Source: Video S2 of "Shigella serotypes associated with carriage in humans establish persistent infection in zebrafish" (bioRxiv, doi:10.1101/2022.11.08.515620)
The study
The authors inject fluorescent Shigella into living zebrafish larvae and follow bacterial numbers, host survival and host immune cells over hours to days, comparing bacterial strains and serotypes.

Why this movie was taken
It belongs to the part on how the bacteria and macrophages interact in the living animal. Tg(mpeg1::Gal4-FF)gl25/Tg(UAS:LIFEACT-GFP)mu271 larvae express LifeAct-GFP (an F-actin label) in macrophages, shown in green. The bacteria are S. sonnei 53G carrying mCherry, shown in red. About 1000 CFU were injected into the bloodstream through the caudal vein at 2 days post-fertilisation. No antibiotic treatment is mentioned for this movie. Larvae were anaesthetised, held in low-melting agarose and imaged by confocal microscopy. Single panel, both colours merged; images every 6.5 min for 12 h, from 24 to 36 hours post-infection. No clock or scale bar is visible in the first and last frames; the exact body region filmed is not stated.

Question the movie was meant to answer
What happens to macrophages and to the bacterial fluorescence associated with them over these 12 hours?

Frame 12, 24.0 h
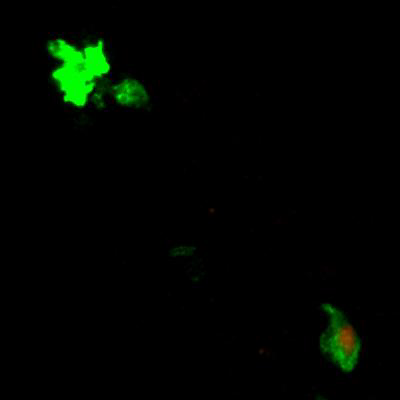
Macrophages are the larva's main scavengers of blood-borne bacteria: they engulf them by remodelling cortical actin, enclose them in phagosomes and normally acidify and digest them. Shigella can resist this; in other infection models it escapes into the cytosol and can kill macrophages, although in human macrophages S. sonnei escapes the vacuole and kills less efficiently than S. flexneri (PMC6918081). The film asks which side prevails a day after injection, once the initial clearance should be over: whether the host cell destroys its cargo, carries it as a lasting reservoir, or dies and releases it.

At 24 h, one macrophage holds a compact, oval mass of mCherry surrounded by LifeAct-labelled cytoplasm. It is probably many bacteria packed together, but this view cannot separate a vacuole from a cytosolic cluster, and because mCherry can outlast the bacterium, the signal does not prove viability. The host cell looks intact, with a tapered protrusion suggesting a working actin cortex. Far from it, a very bright, lobed macrophage, or several in contact, and a dimmer rounded neighbour carry no visible bacterial load; even where LifeAct is saturated, no mCherry stands out beneath it. Their brightness differences may reflect uneven Gal4/UAS expression rather than actin content. A few faint mCherry specks lie outside labelled cells, perhaps stray bacteria or debris, so most of the visible bacterial signal is confined to a single macrophage.

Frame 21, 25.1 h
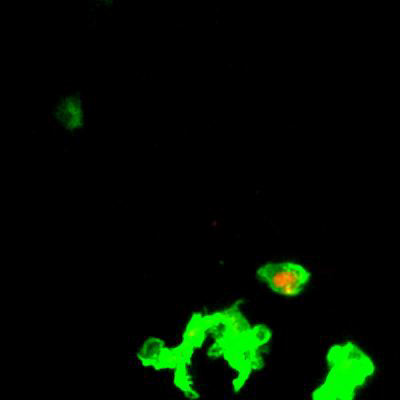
Uninfected-looking macrophages now gather briefly beside the loaded one. Highly motile cells enter the area within about half an hour, switching between stretched and many-lobed shapes as their actin cortex is rebuilt. One meets or overlaps the infected cell at 24.9 and 25.0 h, but by 25.1 h the two are apart and the mCherry mass remains with its original host, so no wholesale transfer occurred. Infection or stress signals may draw them in, though patrolling could also explain the visit. Ring-like LifeAct folds on the visitors suggest ruffles or macropinocytic cups; faint mCherry-like spots within them could be sampled bacteria or signal overlap.

The infected macrophage is alive enough to move and reshape: it elongates around 24.6 h, with its cargo partly divided, shifts about a cell length toward the visitors, and shortens into a compact cell with a brighter actin rim. Its mCherry is now brighter and also covers roughly twice the area it did at 24.0 h. Tighter packing would not enlarge it, and LifeAct over the mass rises as well, so a rounder cell or better focus is likelier than bacterial growth. Rounding alone does not establish death.

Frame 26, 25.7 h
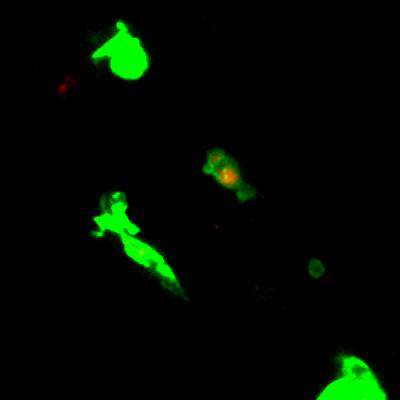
The infected macrophage still has working motility despite its load. It moves about two cell lengths within one 6.5-min step, trailing a thin tail toward its former position, then slows and keeps reshaping nearby. A stationary mCherry speck rules out tissue drift as the cause. This argues against the compact shape at 25.1 h being early death. The cargo travels with its host and now sits as a large and a small cluster, probably because cell deformation has separated packets of bacteria, since no release is visible.

From 25.4 h, two or three mCherry spots appear outside LifeAct cells and change position together, if they are the same group. Shigella lacks functional flagella, so an unlabelled carrier is likely, perhaps a neutrophil or a non-expressing macrophage. Some earlier "stray" specks may likewise be intracellular.

The bright visitors disperse and others pass through, which looks more like patrolling than lasting recruitment. A small, dim LifeAct ring stays roughly in place, possibly a rounded cell or fragment.

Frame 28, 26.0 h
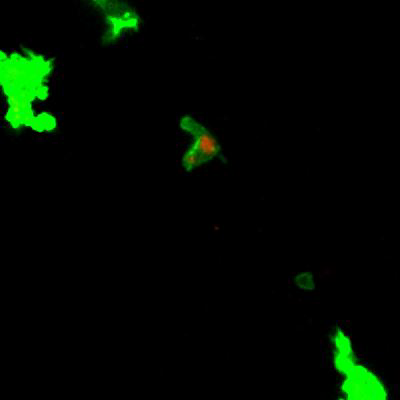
The infected macrophage keeps migrating with its cargo, so a day-old burden has not yet disabled its polarity or motility. By 25.9 h it pushes out one long protrusion with the bacterial mass behind it; at 26.0 h it has two arms, like a cell extending competing fronts, and a fine process that is probably a retraction fibre. The large mCherry cluster sits where the arms meet, with a smaller one in an arm. Both remain inside the cell, with no release or obvious growth. The less yellow signal probably reflects less LifeAct overlap or a focus change, and does not show killing.

The presumed unlabelled carrier is gone by 25.9 h. Faint yellowish spots appear in bright macrophages nearby at 26.0 h, but no uptake was seen, so the carrier may simply have left the imaged volume.

The dim LifeAct ring now shifts by about its own width and becomes angular while the mCherry speck stays fixed, favouring a small living cell or part of one over an inert fragment.

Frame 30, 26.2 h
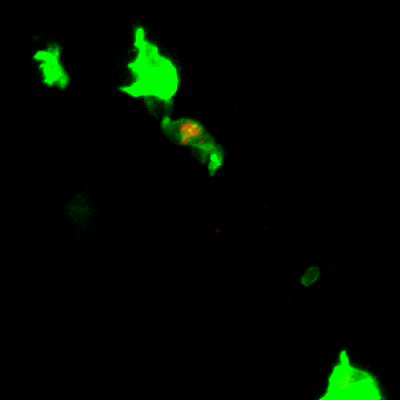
The infected macrophage withdraws both arms within one frame, rounds up, then stretches out again by 26.2 h. Such fast reversal fits a cell rebuilding its actin cortex and choosing a new axis, not one collapsing. LifeAct is now brightest at the end away from the bacteria, as in an active protrusion or a contracting rear. A dim strip lay just beyond that end at 26.1 h, so this part could be an extension of the host reconnecting in view or a second cell pressed against it.

The mCherry clusters, separate at 26.1 h, have drawn closer together and stay inside the host. Their LifeAct overlap brightens at 26.1 h, then becomes patchy; actin around the bacteria is possible, but overlying cortex would look the same.

A bright macrophage, probably the one formerly off to the side, now reaches almost to the infected cell with a thin, dim skirt like a lamellipodium. Contact is possible, but no cargo transfer is visible.

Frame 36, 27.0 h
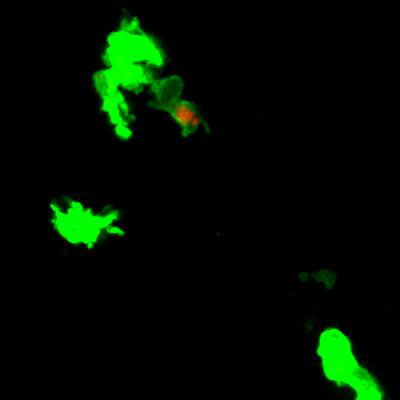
The infected macrophage still polarises and crawls, dragging its bacteria behind. It draws in to a compact cell by 26.4–26.5 h, which makes the bright far end at 26.2 h more likely its own extension than a second cell. From 26.6 h it pushes a LifeAct-rich front toward the bright macrophages while the mCherry mass stays in the rear. That body shifts noticeably only by 27.0 h, trailing a fine process, probably a retraction fibre. A dim, LifeAct-rimmed oval ahead of the cargo could be the nuclear region, a vacuole or an overlapping cell.

The front meets or overlaps a bright macrophage at 26.7 h, parts at 26.8 h and meets again at 27.0 h. The cargo remains with its host, without clear growth or loss. A one-frame mCherry streak outside LifeAct cells at 26.7 h suggests something fast-moving, perhaps carried in blood or an unlabelled cell, with no visible link to release.

The small dim cell shows two LifeAct pieces at 27.0 h: fragmentation, or lobes joined out of view.

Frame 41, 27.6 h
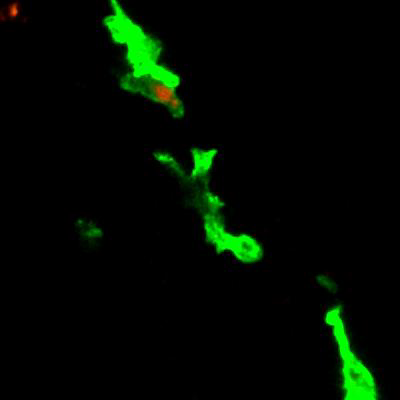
The infected macrophage keeps its cargo through repeated contact with a bright neighbour. It stretches and shortens, sends out a thin process at 27.5 h, then draws it in by 27.6 h. The two cells touch or overlap from 27.1 to 27.3 h, separate at 27.5 h and press together again, yet the mCherry stays in its host without clear loss or growth. The dim oval reappears beside the cargo as the cell moves, favouring its own nuclear region or a vacuole over a second cell.

A spiky macrophage unfolds toward the infected cell by 27.2 h. Probably the same cell then becomes a thin, branched chain heading away, so its visit looks like patrolling. If so, cell thickness and focus, as well as expression, affect LifeAct brightness.

Beyond the labelled cells, a body bright in the mCherry channel gradually appears from 27.2 h and brightens. It also gives signal in the LifeAct channel, which earlier free mCherry specks almost lack, yet no actin rim surrounds it. It could be bacteria in a weakly labelled cell coming into view, or autofluorescent material. The small dim cell's second piece is gone from beside it by 27.2 h, leaving its fate unresolved.

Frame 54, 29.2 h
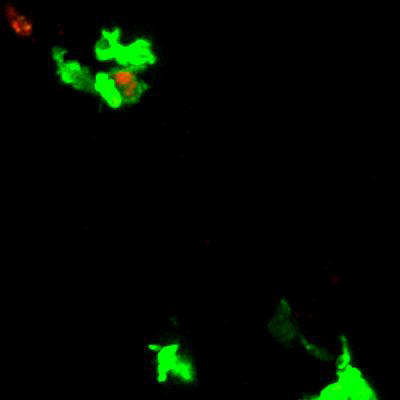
The infected macrophage has slowed and rounded while keeping its bacteria. It holds a tail until 28.5 h, withdraws it by 28.7 h, then shifts only about a cell width. Its LifeAct rim persists, and a dark, actin-rimmed round space at 28.9 h could be a vacuole, a macropinosome or a fold around fluid. Earlier rounding reversed, so this is not yet evidence of death. The mCherry mostly remains as two changing clusters without clear net loss or growth.

A bright macrophage stays against or beside the host until 28.9 h. At 29.1 h strong LifeAct covers the whole mCherry mass, with a ragged extension to one side, as if a neighbour lay over or briefly embraced the host; by 29.2 h the host's own outline is exposed again and several macrophages flank it. This weakens my patrolling-only reading: contact or danger signals may be retaining them, though confined tissue could too. Yellowish spots in a flanking cell could be sampled bacteria or overlap; no transfer is visible.

The body outside labelled cells disappears from view, then returns larger and grainy from 28.9 h. Its LifeAct-channel signal again follows its mCherry-channel signal point for point, so it may be autofluorescent and need not be bacteria in a moving carrier. Elsewhere, macrophages continue to stretch, branch and pass through.

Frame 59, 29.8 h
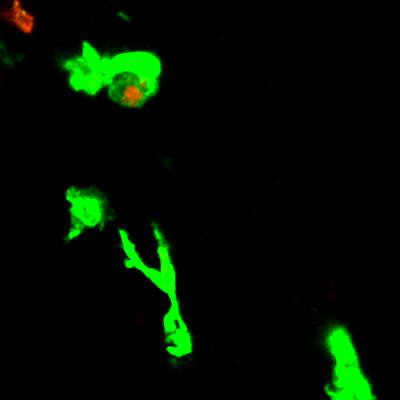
A bright macrophage is now wrapping around the infected one. At 29.4 h it covers only the host's edge as two other flankers separate or leave view; it then spreads into a cap and, by 29.8 h, an arc around roughly half of the rounded host. This could be an early phagocytic cup, as when macrophages engulf dying cells, or simply a cell crawling over its neighbour. The host's rim is still labelled and it changed shape until 29.7 h, so its death is not established.

The mCherry gathers into one main mass, with a small spot at the border with the wrapping cell. That spot could be a bacterial packet being sampled or the old second cluster seen through overlap.

A macrophage passes close to the outside mCherry cluster without visible uptake, and another abuts the wrapping cell by 29.8 h. So retention applies mainly to one neighbour, while the other visitors turn over. Farther away, a macrophage extends two long arms, probably probing alternative paths through tissue.

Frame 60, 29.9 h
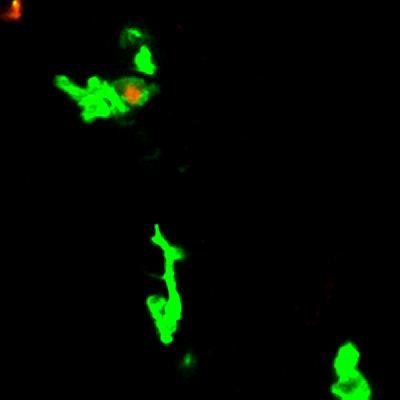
The wrapping macrophage has let go within one 6.5-min step, leaving the infected cell and its bacteria behind. The arc around the host is gone. A compact bright cell or fragment now sits just beyond the host, across a dark gap, while a branched macrophage presses against the host's other side. Which of them is the former wrapper is unclear, since cells here can travel more than a cell length between frames. So rapid a withdrawal weakens my phagocytic-cup reading: this was either an abandoned attempt or, more simply, a neighbour crawling over the host.

The host keeps a LifeAct rim and becomes smaller and more angular, with a dim projection that could be its own protrusion or a neighbour's trailing edge. Its main mCherry mass persists. The small border spot is no longer distinct and does not appear in either neighbour, so it may have rejoined the mass or left focus; transfer is unproven.

Elsewhere, the two-armed macrophage has retracted one arm, consistent with choosing a single path. The outside mCherry-channel body loses about half of its visible area but stays partly in view, so it has shifted or changed focus and has not left.

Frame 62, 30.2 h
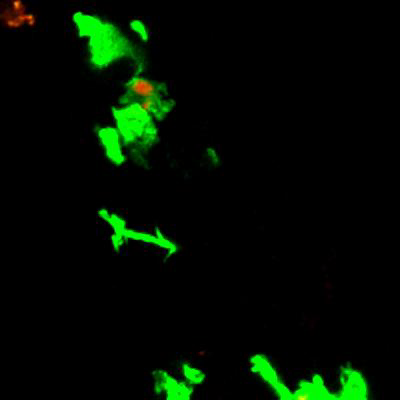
Neighbouring macrophages embrace the infected cell again and again without engulfing it. At 30.1 h one lies along its edge as a thin, LifeAct-rich arc, while another spreads a ruffled, beaded sheet on the opposite side. By 30.2 h the arc-shaped cell has probably pulled back into a broad fan, leaving a dim strand that reaches the host, and the second has drawn into a compact body against it. The recurrence makes chance crawling a weaker explanation than I suggested at 29.9 h: the host may be displaying contact or danger signals, though confined tissue could also funnel cells past it.

The host's LifeAct outline has gone from smooth to ragged and lobed. This could be renewed ruffling, early blebbing or overlap with neighbours. Its main mCherry mass persists, and the small packet reappears beside the compact neighbour, so it was probably hidden rather than transferred.

The outside mCherry-channel body, never fully lost from view, separates into dimmer grains, as a changing focus or a deforming cell would make it. A bright macrophage entering far away contains a yellowish spot, possibly ingested bacteria.

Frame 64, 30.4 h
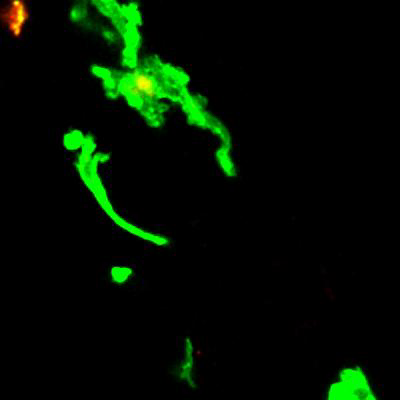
Neighbouring macrophages now converge on the infected cell and cover it, the strongest sign so far that one may be taking it up. At 30.3 h strong LifeAct overlaps only one side of the mCherry mass; by 30.4 h it overlaps the whole mass, and the host's own dim, ragged outline can no longer be told apart from its neighbours. A macrophage could be engulfing a dying host along with its bacteria, but cells stacked above and below it would look the same. The mass persists at roughly similar size, so neither digestion nor release is evident; the small packet is no longer distinct.

A branched macrophage appears nearby at 30.3 h, and probably the same cell joins the cluster by 30.4 h, trailing a long tail. This favours attraction over chance passage. A round, actin-rimmed cup beside the host at 30.3 h holds no visible mCherry and is gone one frame later, perhaps a macropinocytic cup. The outside mCherry-channel body roughly doubles in area and brightness by 30.3 h, within one 6.5-min step. That is far too fast for bacterial growth, so it has moved further into view or focus.

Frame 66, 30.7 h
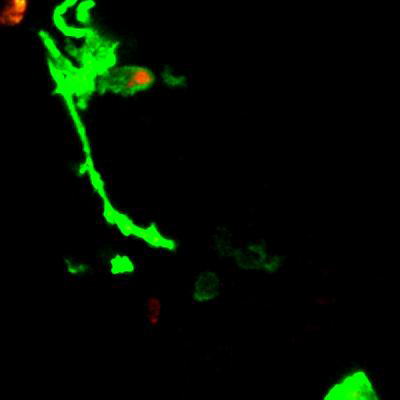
The infected macrophage comes out from under its neighbours still holding its bacteria, so the convergence at 30.4 h was probably overlap or close embrace, not the uptake I thought likely. By 30.6 h the bright macrophages have drawn to one side, one arching over the host, and the trailing tail has been pulled in or has left view. By 30.7 h they touch only one end of a dim, elongated cell whose LifeAct level matches the original host's. Its smooth rim at the free end suggests an intact actin cortex, arguing against the ragged outline being terminal blebbing. The mCherry mass sits at that end, with a short extension and less LifeAct overlap, without clear growth or loss.

The long macrophage stretches until its far end meets or overlaps the cluster, perhaps drawn there too. A dim mCherry body of two or more grains appears elsewhere at 30.7 h without a labelled host, possibly in another unlabelled carrier.

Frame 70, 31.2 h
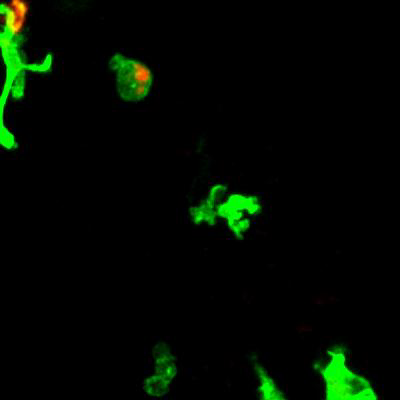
The infected macrophage outlasts the embrace: its neighbours let go and leave, and it keeps its bacteria. At 30.8 h a bright macrophage is still joined to or overlapping one end, while another stretches up to the free end. By 30.9 h a gap has opened, and the bright cells then move off, so whatever held them was not binding. The host draws in, becomes two-lobed at 31.1 h, then rounds up with one small lobe by 31.2 h. Changing lobes within a continuous LifeAct rim suggest a contractile, living cortex, though the last lobe could be a bleb. Its mCherry stays as a main mass and a small packet that comes and goes, without clear loss or growth.

By 31.2 h a branched macrophage, perhaps one of the departing cells, overlaps the outside mCherry cluster. It could be contacting or engulfing the presumed carrier, or simply crossing it.

The dim mCherry body moves by 30.8 h. At 30.9 h a dim, elongated macrophage carries a faint mCherry edge, gone next frame: brief overlap or a weakly labelled carrier.

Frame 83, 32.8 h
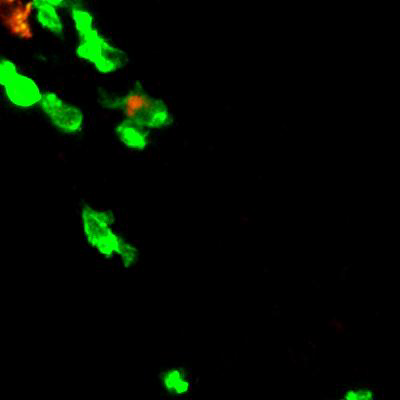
The infected macrophage keeps its bacteria and regains motility after rounding up, so the small lobe at 31.2 h was not a sign of terminal blebbing. It spreads by 31.4 h and extends a long arm by 32.3 h, though its loaded body moves less than a cell width. Its mCherry splits into several packets at 31.7 h, as a bright neighbour presses against it, then regroups by 32.0 h. Deformation probably rearranges the packets; no clear growth, loss or release follows. Neighbours leave by 32.0 h, and others touch or overlap it by 32.5 h, so contact recurs without engulfment. Its ragged outline at 32.8 h could be fine protrusions or a flanking cell.

The outside mCherry-channel body outlasts the branched macrophage's visit, favouring crossing or brief contact over engulfment. Its orange tint persists without that cell. Free mCherry grains of equal brightness show almost no LifeAct-channel signal, so simple spillover cannot explain the tint. The two signals match closely and no actin rim lies outside them, so this is either a weakly labelled carrier packed with bacteria or an autofluorescent body such as pigment or debris.

Brief mCherry grains appear outside labelled cells at 31.4 h; by 31.7 h an oval macrophage nearby has an mCherry-positive spot at one end, possibly uptake, but capture was not seen.

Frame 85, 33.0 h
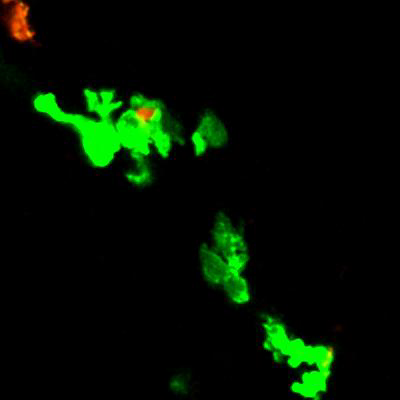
Bright macrophages converge on the infected cell again, in two fast steps, and this time the host can no longer be followed with certainty. By 32.9 h the neighbour beneath has probably let go, and the host shows a rounder LifeAct rim with one lobe, so its ragged edge at 32.8 h was transient. A branched macrophage has meanwhile reached over its loaded end. By 33.0 h a large, tailed macrophage has joined, and bright LifeAct surrounds much of the mCherry mass, which persists without clear growth.

A dim macrophage now lies just beyond the cluster without visible bacteria. It could be the host, separated from a cargo now held by a neighbour, but a passing cell is equally plausible, and similar embraces before ended without transfer.

Far away, another macrophage enters with mCherry spots that stay with it as it reshapes, favouring ingested bacteria over chance overlap. A nearby mCherry speck stays put. The outside cluster remains as bright macrophages beside it leave.

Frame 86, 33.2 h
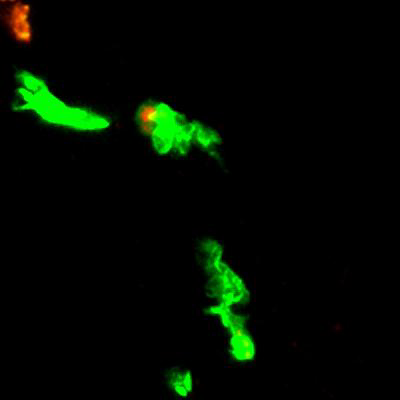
The infected macrophage probably comes through another embrace with its bacteria. The large, tailed neighbour has let go and is crawling away toward the outside cluster, with a forked, LifeAct-rich front and no visible cargo. This exposes the mCherry mass inside a dim, rounded LifeAct halo, consistent with the original host, with a faint second packet beside it. That makes the dim macrophage beyond the cluster at 33.0 h less likely to have been the host, and argues against transfer to the departing cell. A bright macrophage still presses against or overlaps the loaded side, so partial engulfment remains possible. The host's rim is now hazy rather than crisp: its cortex may be weakening, but a shift out of focus would blur it too, and the bacteria also look softer.

Farther away, a compact macrophage with several mCherry-like spots now touches the dimmer group. It is probably the spotted cell seen before, carrying its cargo along, while the nearby speck stays behind. The outside cluster persists.

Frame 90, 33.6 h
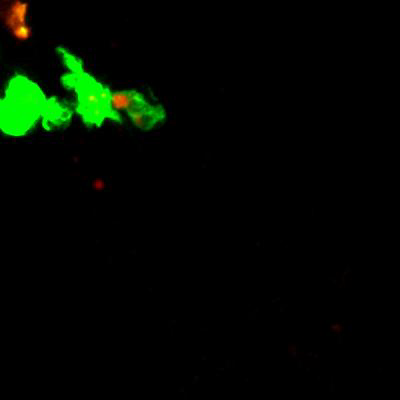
The infected macrophage is released again with its bacteria, but by 33.6 h their position within it is less certain. By 33.3 h the pressing neighbour is gone and the host's LifeAct outline is defined again, so the haze at 33.2 h was probably overlap or focus, not a weakening cortex. It narrows, then broadens by 33.5 h with a thin, folded rim like a ruffle, indicating active actin remodelling. Its mCherry lies inside as a main mass with small packets strung along one side.

By 33.6 h the mass has rounded up at the host's edge with little LifeAct around it, touching a newly arrived bright macrophage; a small packet stays in the host. It could be a bulging host lobe, a packet being expelled or the start of a handover. The newcomer's three yellowish spots do not prove transfer: it may be the spotted macrophage, whose group left its earlier position by 33.5–33.6 h.

A round, actin-rimmed structure at a neighbour's tip at 33.5 h resembles a macropinosome. An mCherry speck appears nearby at 33.6 h, its origin unseen.

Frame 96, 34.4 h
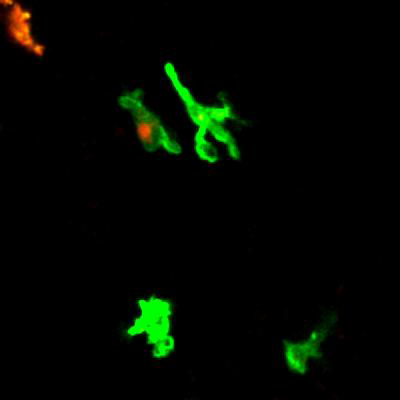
The infected macrophage keeps its bacteria and resumes active shape change once its neighbours leave, so the edge position at 33.6 h was not an expulsion or handover. By 33.8 h the spotted neighbour has pulled away and the mCherry mass lies inside the host's LifeAct outline again. A bright macrophage with similar spots lies along the loaded side at 33.9 h, then separates by 34.0 h without taking the mass. Its spots look like cargo it already held.

The bright group is out of view by 34.3 h. The host, rounded until 34.1 h, sends out a broad lobe and by 34.4 h is spindle-shaped, with actin-rimmed extensions at both ends, so its cortex still works without neighbours. The small packet loses distinctness, probably through rearrangement or focus; no clear growth or killing is evident.

A macrophage meets or overlaps the outside cluster at 34.0 h without removing it, and the cluster later stretches like cargo in a deforming carrier. New macrophages pass through, including a branched one near the host with a yellowish spot.

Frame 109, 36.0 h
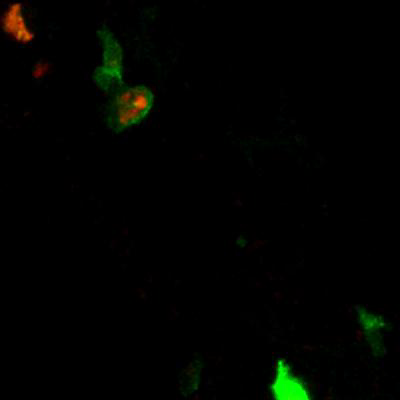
The infected macrophage ends the film alive and still loaded, with its bacterial signal resolved into several packets in a rounded cell. It draws in by 34.6 h, divides into two mCherry-bearing lobes at 35.3 h, then spreads a ruffled, LifeAct-rich sheet at 35.5–35.8 h. The dim elongated part beside it at 36.0 h is probably a second macrophage, since one is nearly separate from it at 35.6–35.9 h.

The packets first stand out at 35.0 h, in one step, when the imaged plane or tissue evidently shifted: the host is displaced by about half its length, the outside body dims by about 40%, a stationary speck vanishes and faint new structures appear and remain. From then on the host's mCherry covers more area but is dimmer on average, and its total stays within the range seen earlier in this cell, as at 25.1 h. A different slice through the same load, or loosening of it, explains this at least as well as bacterial growth.

From 35.0 h, mCherry bodies about as large as the host's mass also come into view and change position, some passing close to the host. The brightest have a faint LifeAct surround that free specks lack, so weakly expressing macrophages may be carrying them; release from the host is possible but unseen. The long bright visitor at 34.9 h has left without the main mass.

So this macrophage neither visibly cleared its cargo nor clearly died, consistent with a persistent reservoir, though mCherry cannot prove viable bacteria. The outside body persists too.

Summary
Macrophages engulf blood-borne bacteria and normally digest them in acidified phagosomes, while the actin cortex drives uptake and crawling. Here one macrophage, probably the same cell throughout although it was hard to follow in crowds, kept an mCherry-positive load of *S. sonnei* and stayed alive enough to move from 24 to 36 h on the labelled clock. (At the stated 6.5-min interval this stretch lasts about 10.5 h; just over an hour of earlier imaging shows a macrophage with the same kind of load in nearly the same place.) It crawled with its cargo until about 28 h, with the bacteria in its rear at 27.0 h. It then stayed within about a cell length, repeatedly rounding, spreading and extending arms, which implies a working cortex. Brighter, mostly unloaded macrophages pressed against, covered or partly wrapped it (29.1, 29.4–29.8, 30.1–30.4, 33.0 h), but each time they left and the main bacterial mass stayed behind. Bright visits became rare after 34.3 h although the load remained. From 35.0 h the load appeared as several packets over a larger area, but this began in the same step as a shift of the imaged plane or tissue. A few other macrophages carried small mCherry spots (clearest from 33.0 h), and dim LifeAct cells probably carried others after 35.0 h. A body outside clearly labelled macrophages, seen from 27.2 h with gaps and to the end, is bright in both channels and may be autofluorescent.

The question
The movie answers partly. One loaded macrophage probably survived the whole recording without visibly clearing its cargo, losing it or handing it over: the mCherry is inside it at 24.0, 27.0, 30.2, 32.8 and 36.0 h, and its continued reshaping argues against death. Its total mCherry rose and fell with cell shape, overlap and focus, with no steady trend; the late increase in area came with lower average brightness and a field shift, so it does not show growth. This fits a persistent reservoir, and agrees with S. sonnei escaping vacuoles and killing human macrophages less than S. flexneri (PMC6918081). In zebrafish, S. flexneri can also persist in macrophages, but some loaded ones die, losing their label (PMC3764221); that was not seen here. The film cannot show whether the bacteria were alive, dividing or merely still fluorescent, nor whether they sat in a vacuole or the cytosol. Neighbours came and went, so their fate is unknown. With one well-followed host in one larva and no uninfected control, the result cannot be generalised.

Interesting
1. Neighbours repeatedly embraced the loaded macrophage and then withdrew (29.1–33.6 h). It may display danger or "eat-me" signals too weak to trigger engulfment, or tissue may funnel cells past it. The contacts are clear, but attraction is uncertain: bright macrophages also crossed this place before the host arrived, gathered as often elsewhere, and became rare later although the cargo was still there. Compare visit rates and durations at loaded and unloaded macrophages in the same tissue, using 3D imaging at shorter intervals.

2. The compact load appeared as several packets from 35.0 h. This could mean a different optical slice, simple unpacking, a breaking vacuole or bacterial growth. The change in appearance is clear, but it coincides with a field shift, so a biological change is unproven. Test with full-depth stacks, total mCherry through the whole cell, a growth or viability reporter, and a galectin marker of vacuole damage.

3. A large body outside clearly labelled macrophages was seen from 27.2 h, with gaps, and to 36.0 h. Its signals in the mCherry and LifeAct channels match point for point without an actin rim, while free mCherry specks have almost no LifeAct-channel signal. It could be bacteria packed in a weakly labelled cell, or autofluorescent pigment or debris. Its persistence is fairly sure, its identity is not. Test with uninfected siblings, spectral imaging, an independent macrophage marker and a neutrophil reporter line.

